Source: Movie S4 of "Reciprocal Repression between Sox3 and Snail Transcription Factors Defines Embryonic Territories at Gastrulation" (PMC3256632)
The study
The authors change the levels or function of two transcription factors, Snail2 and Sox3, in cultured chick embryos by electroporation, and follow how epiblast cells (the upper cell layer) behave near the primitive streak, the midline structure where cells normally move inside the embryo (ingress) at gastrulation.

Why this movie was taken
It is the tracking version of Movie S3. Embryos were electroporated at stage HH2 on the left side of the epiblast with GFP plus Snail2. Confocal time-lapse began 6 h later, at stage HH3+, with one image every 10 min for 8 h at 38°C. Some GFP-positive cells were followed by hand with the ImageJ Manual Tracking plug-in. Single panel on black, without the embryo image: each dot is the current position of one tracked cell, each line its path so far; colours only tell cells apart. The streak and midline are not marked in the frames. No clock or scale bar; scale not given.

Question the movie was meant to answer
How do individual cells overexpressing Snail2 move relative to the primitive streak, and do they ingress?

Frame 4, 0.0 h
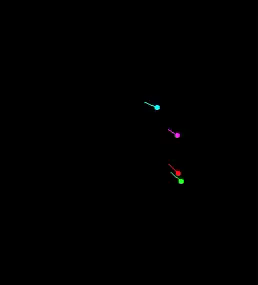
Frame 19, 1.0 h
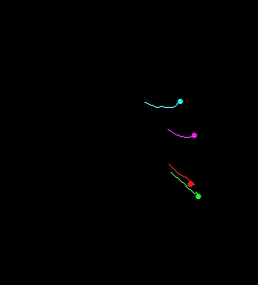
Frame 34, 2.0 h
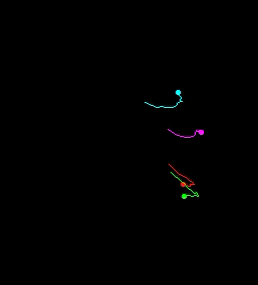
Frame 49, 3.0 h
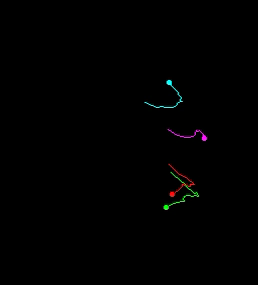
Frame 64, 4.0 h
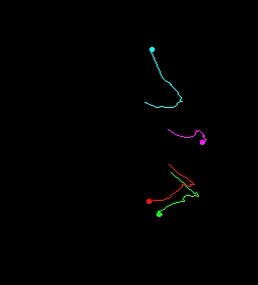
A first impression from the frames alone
Two-step exit: a short retreat, a shared halt at the same mediolateral level, then near-synchronous release. Frames: the two cells turn at slightly different distances from the midline at about 1.0 to 1.1 h and step back. By about 2.0 h both stop at almost the same mediolateral level, a little lateral to the innermost streak cell. Until about 2.7 h they barely move laterally and only creep along the axis, then within roughly 10 to 20 min both accelerate outward. Both the shared level and the shared release time are unexplained. Inference: the halt may be the stage of junction loss, basement-membrane passage or repolarisation beneath the streak edge, with release when mesenchymal polarity is established or a local barrier clears. The dwell, rather than arrival, could be the step that Snail2 dose would alter.

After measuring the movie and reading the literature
Shared cell pause seen only where cells vanish
Two hand-tracked chick cells seem to pause together before leaving the streak, but at that time neither can be followed in the underlying fluorescence movie and the streak edge is sliding past them, so the shared pause is not established as something the cells did.

In chick gastrulation, epiblast cells converge on the primitive streak, ingress and migrate away beneath it. Two neighbouring Snail2 cells appear to turn, step back, halt together, then leave together. The decisive test, depth or full-resolution images during the halt, is not available.

The drawing shows the sequence in 2 of 4 tracks, in one embryo. The dots retreat to about 182-184, stay 40-50 min and leave one image apart. The shared level is weak evidence, because the cells start about 2 px apart.

Whether the cells did this is another matter. Movie S4 registers on its source, S3, two images late with no offset. Red and green sit on GFP cells early and late, but in the halt 2 of 2 have no on-cell contrast (0.10 and -0.10, against 1.0-2.1 before and after), while magenta has (1.60). Their signal collapses at the turn, and blind linking loses both at k6-7 while following magenta to k17. The bright streak band meanwhile sweeps across the marks. Why the signal drops, and what the tracker did across the gap, are untested; leaving focus on ingression is plausible.

The reference frame matters too. Tissue under the dots is still converging, and the distance of both dots from the streak edge grows in every image of the halt. Relative to the streak the drawn cells slow but do not stop.

Several results go against a pure artefact. The slowing is real in the drawn tracks, to about 1.6-2 from about 5 px per image. Cyan is also off-cell for most of its path yet draws no such plateau, so loss of the cell does not by itself make one. On-cell recovery is patchy, and the tracker may have seen more than the compressed movie shows. A real slow phase therefore keeps about 24%.

The halt is absent in 0 of 7 tracks having it in the DN-Sox3 and Snail2+Sox3 movies (longest 2 intervals), and 0 of 5 blind outward tracklets in S3; both samples are small. The GFP track movie is too coarse.

The paper's passages do not mention a pause; Figure 4G draws a smoothed V, and Figure 1 is fixed tissue. The nearest work reports non-synchronous ingression of neighbours in chick (PMC4029171). In mouse about half of ingressing cells leave within 30 min of a neighbour (PMC10171865), so one close pair needs no gate. Junction loss, basement-membrane passage and repolarisation were not tested and cannot be read here.

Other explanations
1. Real slow phase beneath the streak edge, then faster lateral migration (about 24%). For: residual slowing; signal falls at the turn, as expected if cells go deep; tracker may have seen dim cells. Against: 2 of 2 not visible then; 0 of 7 other tracks and 0 of 5 blind outward tracklets show a plateau of 4. If dimming marks ingression, it precedes the halt, against the halt being basement-membrane passage.

2. Shared gate or synchronized EMT release (about 3%). For: releases one image apart, n=1 pair. Against: the other 2 of 4 cells turn and leave at other times; neighbouring chick cells need not ingress synchronously (PMC4029171); in mouse 52% of tracked ingressing cells leave within 30 min of a neighbour (PMC10171865), so a close pair needs no gate.

3. Stage drift or repeated frames alone (about 3%). For: an axial shift of about 1-2 px/image at k7-9. Against: it is in y, the halt is in x; the two sides converge rather than drift together; held video frames are the regular 2-3 per image.

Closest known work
Nearest: PMC4029171 (opened, passages), chick, nuclei tracked at HH3+ every 10 min: repeated incomplete delamination, most cells ingress within 1 h near the streak, neighbours not necessarily synchronous; in their model EMT cells stay tethered before release. Same: delay between arrival and release. Different: no Snail2, no shared lab-frame halt. Left as new: only a possible slow phase in 2 cells, unverified.
PMC10171865 (opened, passages): mouse, asynchronous apical constriction; 52% of ingressing cells leave in pairs or small groups within 30 min.
PMC7511600 (opened, passages): review; basement membrane degraded before ingression, then migration; no such halt in passages read.
PMC6450669, PMC12578438 (abstracts only): nascent mesoderm migration; no two-step exit stated.

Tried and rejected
Other lags and offsets between S4 and S3, per cell and window: none gives consistent on-cell contrast for both cells at k6-17. Log-scaled crops: only a faint blob near green to about k7. Phase correlation and block matching: convergence, not stage motion, dominates. Blind linking back from k20 could not recover the drawn halt for either cell; the magenta backward seed failed (nearest peak 4.4 px away), so backward linking has no positive control and is only a hint. Forward cyan linking agrees to k8, then continues medially to x=199 while the drawn track turns; through a dim stretch, so ambiguous. Blind population test: only 5 outward tracklets of 482, too few and biased to bright cells to exclude halts. One bad red point in S2 was not used.

